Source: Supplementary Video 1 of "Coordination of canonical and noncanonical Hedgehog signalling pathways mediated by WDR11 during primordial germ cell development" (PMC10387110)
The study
The authors ask whether WDR11, a protein linked to the human reproductive disorder Kallmann syndrome, has a role in the development of primordial germ cells (PGCs, the precursors of eggs and sperm) in mice. They compare normal embryos with embryos lacking Wdr11.

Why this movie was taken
It is the normal (wild-type, StellaGFP+/+;Wdr11+/+) embryo in that comparison. A transverse slice of an embryonic day 10.5 mouse embryo was kept alive in culture and filmed by confocal microscopy. Green is GFP driven by the Stella gene promoter, which labels PGCs; the grey image, apparently transmitted light, shows the whole slice. Single panel. One optical section was captured every 15 min for about 10 h (40 frames). No clock, scale bar or structure labels are visible in the frames supplied. The authors tracked only cells that stayed in focus and viable throughout.

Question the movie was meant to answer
How do the green cells behave over time in a normal embryo slice, in their position, movement, number and survival?

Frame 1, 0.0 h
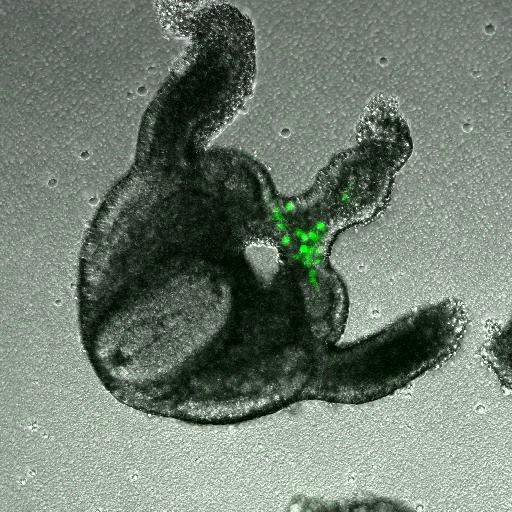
This slice captures primordial germ cells near the end of their journey to the future gonads. The pale oval is probably the neural tube, marking the dorsal side. Ventral to it, the clear opening is probably the dorsal aorta, flanked by two bulges that fit the paired urogenital ridges. The stalk between them is probably mesentery leading to hindgut, and the two long arms are body wall cut open.

In mouse embryos, PGCs leave the hindgut around E9.5, crawl through the mesentery and sort left and right into the ridges by about E11.5. KIT ligand and CXCL12 from surrounding tissue support their survival and guide them, they divide as they travel, and cells stranded at the midline normally die by apoptosis. This wild-type slice sets the baseline of movement, division and survival against which loss of Wdr11 will be judged.

Here, roughly 15 to 20 Stella-GFP cells are in view, most of them clustered at the mesentery root beside the presumed aorta. A few lie along the base of one ridge, a short file enters the other, and a faint signal remains in the stalk, so the population appears to be caught between midline and ridges. One still frame cannot show which cells are moving, and the single optical section misses cells at other depths.

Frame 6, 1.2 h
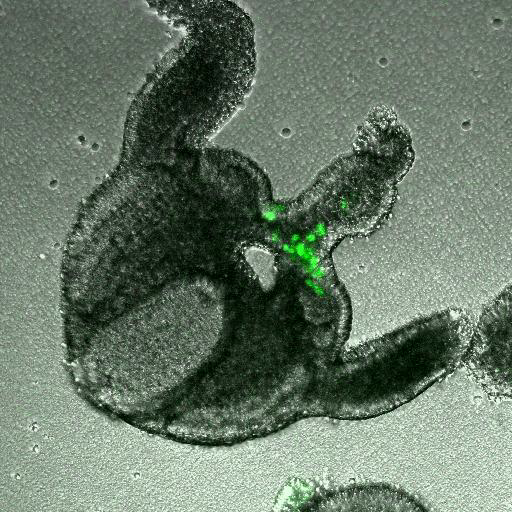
The PGCs seem to be starting to spread from the midline toward both ridges, though much of the cluster still sits at the mesentery root. On one side, the cells at the ridge base gather against its medial edge, forming a bright group by about 0.8 h. They shift nearly one cell width farther than the ridge itself, which suggests active crawling. On the other side, the short file extends slightly deeper, but that ridge drifts the same way, so tissue movement could explain much of this. The faint stalk signal, perhaps from stragglers, rides about one cell width toward the body with its tissue, so this is not homing.

The number of PGCs looks about the same, with no clear division or death. Merging spots could be cells touching or overlapping, so individual identities are uncertain.

Meanwhile the slice expands and its dorsal side spreads. The presumed neural tube broadens toward the dorsal edge and its central slit fades, probably because the cut tissue is relaxing and flattening in culture, although a focus shift could contribute. PGC movement therefore has to be judged against nearby tissue.

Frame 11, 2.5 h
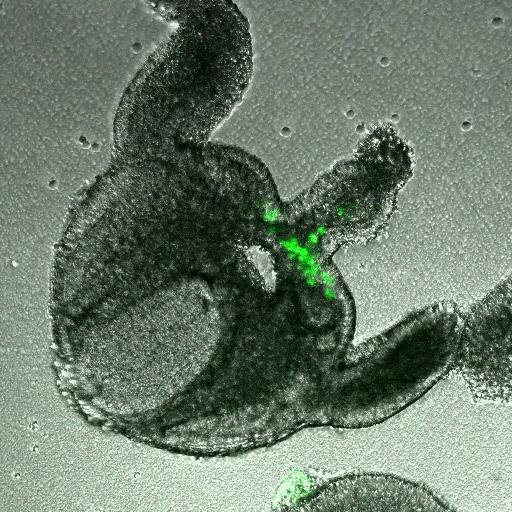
The PGCs seem to be making slow, local progress into the ridges rather than leaving the midline as a group. In the ridge entered by the short file, the leading cells shift toward the ventral, coelomic surface by about twice as much as the ridge edge expands, which strengthens the case for active crawling there. That surface is where the gonad is known to form, beside rounded profiles that are probably mesonephric tubules. The main cluster still forms a nearly continuous chain across the mesentery root, so the cells may be moving while touching one another.

In the opposite ridge, the PGCs barely move. They lie deeper only because the ridge swells past them, and their weaker GFP could mean they are leaving the focal plane. The stalk shortens and carries its faint signal toward the body, so that shift looks passive.

PGC number appears roughly steady, without clear division or fragmentation. The slice keeps spreading dorsally.

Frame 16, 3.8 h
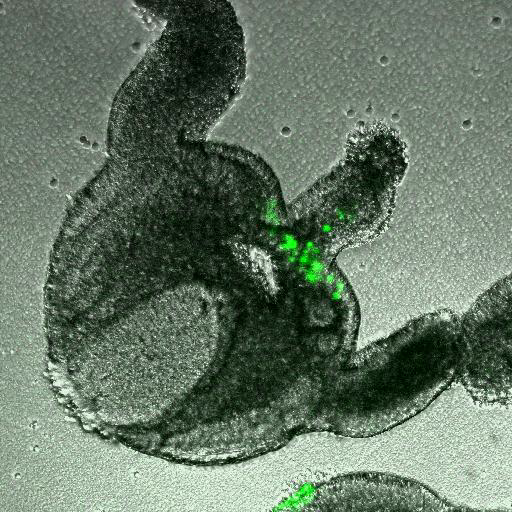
The PGCs are loosening from a compact chain into small clumps and single cells, while net progress into the ridges stays slow. Gaps open across the mesentery root, so cells are moving relative to one another, as expected if each crawls semi-independently. The neighbouring pair at the stalk base shows this best: one cell drops back to join the cluster, while the other ends up slightly farther along the stalk. That parting cannot be simple tissue drift, and it suggests that not every PGC is steadily homing to a ridge.

In the ridge with the file, the deepest cell now advances little faster than the swelling tissue. By 3.5 to 3.8 h a second cell lies beside it, about one cell width nearer the coelomic surface, probably a follower drawing level, although it could have come into focus from another depth. In the opposite ridge, the group stretches along the medial edge as its GFP dims; spreading or loss of focus could explain this.

More separate spots are visible, but no division is clear, and nothing fragments. The presumed aorta narrows and loses its clear lumen, probably as the cut tissue relaxes.

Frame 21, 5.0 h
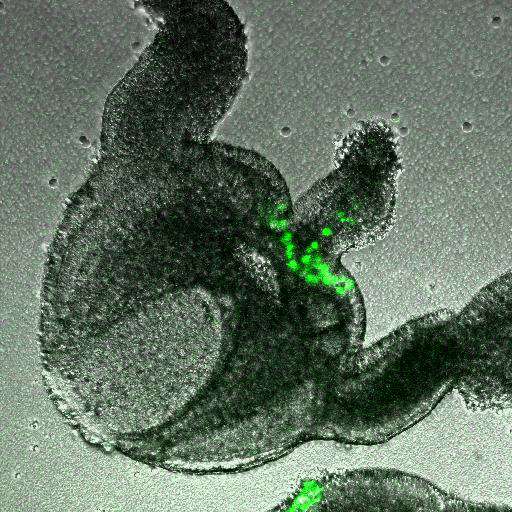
The PGCs are sorting into two streams, one toward each ridge, which fits the left-right split expected at this stage. On the side of the original file, followers close the gaps and form a nearly continuous band, mostly between 4.2 and 4.8 h. Its leading cells now lie just beneath the coelomic surface, where the gonad forms. So the loosening noted earlier was not a steady trend; these cells probably crawl individually while making and breaking contacts.

On the other side, a compact clump draws out into a single-file string, clearest from 4.8 h, that nearly bridges to the opposite ridge. The PGCs already there sharpen into separate, brighter cells, so their earlier dimming was probably loss of focus rather than death. They shift about as far as their ridge does, so that movement could be passive.

A few PGCs remain in the stalk and at its base, without clear homing. More cells are resolved, but focus and separation could explain this; no division or fragmentation is evident.

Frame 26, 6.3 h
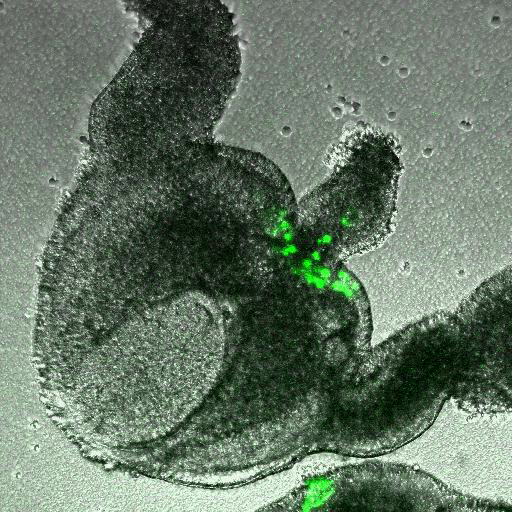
The PGC population is parting at the midline, which strengthens the left-right split, but by short local rearrangements rather than a rapid march. The single-file string toward the opposite ridge breaks: its outer cells stay near that ridge as small clumps, while the innermost cell seems to fall back toward the main cluster. The string was therefore a passing contact between cells, not a stable stream.

On the other side, the continuous band separates into a leading clump beneath the coelomic surface and a trailing group at the mesentery root, clearest from 5.8 h. The leaders move about as far as their swelling ridge, so they may be settling where the gonad forms.

Two PGCs near the stalk base edge toward the body slightly farther than nearby tissue, a hint of late homing. PGC numbers look steady, with no clear division or fragmentation. The presumed aortic lumen disappears, probably as tissue relaxes or focus shifts, and rounded cells gather beside the stalk's cut end, perhaps shed from it.

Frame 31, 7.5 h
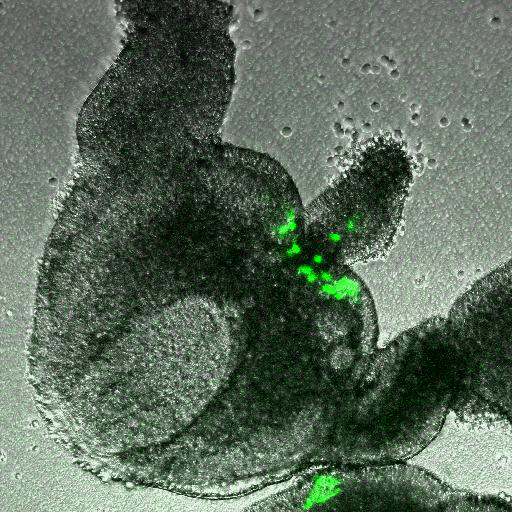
The PGCs on the side of the original file are gathering into one compact group beneath the coelomic surface, where the gonad forms. Followers close the gap behind the leaders by about 6.8 to 7.0 h, then draw away from the mesentery root, leaving only a few separate cells there. The front of the group moves no farther than its swelling ridge, so the leaders probably slow or settle while the followers actively catch up. The gap at 6.3 h was therefore a brief break, not a lasting separation.

In the opposite ridge, PGCs tighten into a small clump, and between about 6.8 and 7.5 h one at its lower edge appears to move more than a cell width deeper, against the local tissue drift, which favours crawling. The pair near the stalk base parts again: the brighter cell moves about one cell width outward along the stalk relative to its tissue, while its partner stays near the mesentery root. This weakens the earlier hint of late homing for the outer cell.

No division or fragmentation is clear; fewer separate spots probably reflect crowding and fading out of focus. The stalk's cut end sheds more rounded, GFP-negative cells, so damage there need not mean PGC death.

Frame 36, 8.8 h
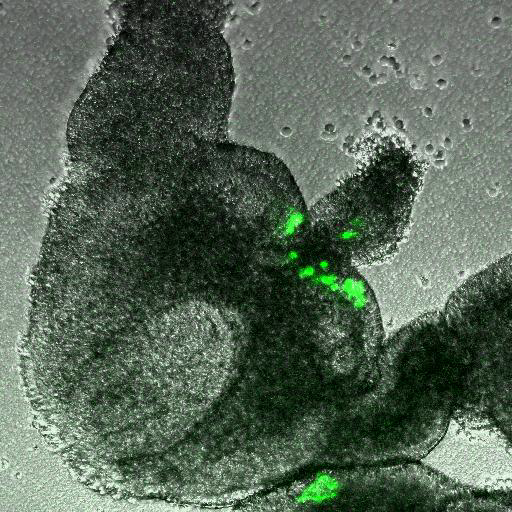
The PGCs keep gathering in the two ridges, and the opposite ridge now shows the clearest active migration. There, a PGC at the ridge base moves up to join the clump between about 7.5 and 8.2 h, covering more than two cell widths against tissue that barely moves. A dim spot left at the base then brightens, probably a second PGC that had lain against the first and comes into focus.

On the side of the original file, the compact group pushes out a tongue about one cell wide along the coelomic surface from about 8.0 h, and its length rises from about 1.2 to 1.7 times its width, probably as PGCs rearrange and spread along the prospective gonad. The tongue outpaces the swelling ridge, so some crawling is likely, while a loose chain still trails to the mesentery root.

The brighter stalk PGC keeps moving outward, away from the ridges, and slightly farther than its tissue. It closes on a dimmer neighbour until the two touch by 8.8 h and look like one elongated cell. This PGC is therefore motile but not homing. No division or fragmentation is clear. The stalk's cut end keeps shedding GFP-negative cells, yet nearby PGCs persist.

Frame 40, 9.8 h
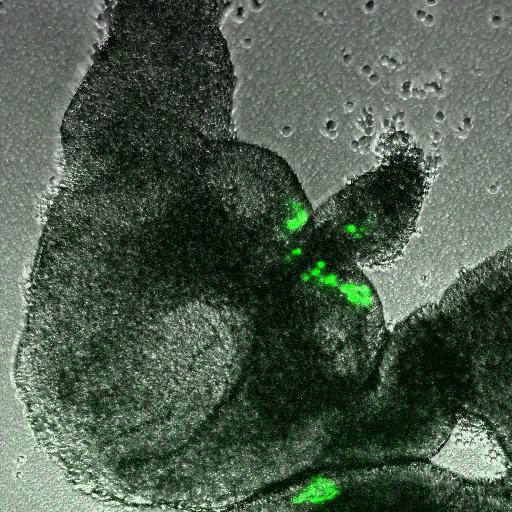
The PGCs end the recording mostly holding their places in the two ridges. On the side of the original file, the tongue along the coelomic surface draws in, but the group does not round up: it stays about 1.7 times as long as wide, and its long axis swings to point from the mesentery root toward the surface. Its front reaches little farther along the ridge, as it would if these cells have largely arrived but still shift against one another.

The trailing PGCs also rearrange. A two-lobed spot at the mesentery root resolves into two by 9.0 h. The same two lobes were visible at 8.2 h, so touching cells parting is the best explanation. The half nearer the ridge drifts with its tissue, while the PGC beside it holds its place against that drift, so the two draw together. In the opposite ridge, the clump and the PGC at its base shift along with the tissue.

The brighter stalk PGC parts slightly from its dim neighbour and looks round again, without fragmenting; it ends nearly a cell width farther out than its tissue. Over 10 h, normal PGCs have stayed visible and sorted toward both ridges by short, intermittent moves, leaving stragglers and no change in number that this section can establish.

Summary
Mouse PGCs are known to leave the hindgut, crawl through the mesentery and enter the paired genital ridges, guided and kept alive by signals such as CXCL12 and KIT ligand; most have reached the ridges during E10.5 (PMC3652777). This wild-type slice catches the final, left-right sorting step. At 0 h, about 60% of the Stella-GFP area lies at the mesentery root and about 20% at each ridge base. By 2.5 h the PGCs form a chain leading into one ridge, and its front cells advance farther than the tissue swells. Between about 3.8 and 6.3 h they make and break contacts: the chain loosens, a single-file string reaches toward the opposite ridge, then breaks, and the population parts at the midline. By 7.5 h followers have joined leaders in a compact group beneath the coelomic surface, where the gonad forms. Around 7.5 to 8.2 h a PGC crawls more than two cell widths to join the smaller clump in the opposite ridge. By 9.8 h about 40% of the GFP area lies in one ridge, 30% in the other and 30% between, and the groups mostly hold position. One stalk PGC instead moves outward, away from the ridges. Meanwhile the slice spreads, its presumed aortic lumen closes, and it comes to press against neighbouring slices, probably culture effects that may carry PGCs passively.

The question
The movie answers this partly. Position is clearest: the midline share of GFP halves while both ridge groups grow. Movement is short, intermittent and uneven. Active crawling is supported where PGCs outpace or part from nearby tissue (2.5, 3.8, 4.2 to 5.0 and 7.5 to 8.2 h), but swelling carries many cells, so true speeds need drift correction. Survival looks good: I saw no clear fragmentation, and bright PGCs persist to 9.8 h, though a cell that fades could have left focus or died. Number cannot be settled: resolvable spots rise from about 12 to about 20 near 5 h, then fall to about 15, which separation, crowding and focus could produce without division or death. Without the mutant, the movie shows only the normal baseline and says nothing about WDR11's role.

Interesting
1. The ridges receive unequal PGC groups, with the larger mass on one side at 7.5 and 9.8 h. This could reflect uneven guidance or starting position, but an oblique section is equally plausible. Confidence is low. Whole-depth counts in many slices, with left and right marked, would test it.

2. PGCs repeatedly form chains and clumps that break and re-form (2.5 to 7.5 h), then stay clumped in the ridges. In other work, mouse PGCs migrate as individuals and aggregate when they reach the gonads, and added KIT ligand reverses that aggregation (PMC3188585). The brief chains here may be cells sharing a narrow path, and the lasting clumps may mark arrival. I am confident of the rearrangements, not of their cause. Membrane-labelled PGCs imaged in 3D, with KIT ligand added or E-cadherin blocked, would test this.

3. Stalk PGCs persist to 9.8 h, and the brighter one crawls about two cell widths outward after 6.3 h until it meets a dimmer neighbour near 8.8 h. It is motile but not homing, perhaps wandering or drawn to the other PGC. KIT ligand has been reported mainly in the mesentery at E10.5 (PMC3652777), and its loss from the midline kills ectopic PGCs (PMC3188585), so local supply might sustain these cells, or death may take longer than 10 h. The movement is fairly certain; its cause is a guess. Longer imaging with a caspase-3 reporter and KIT inhibition would separate these.

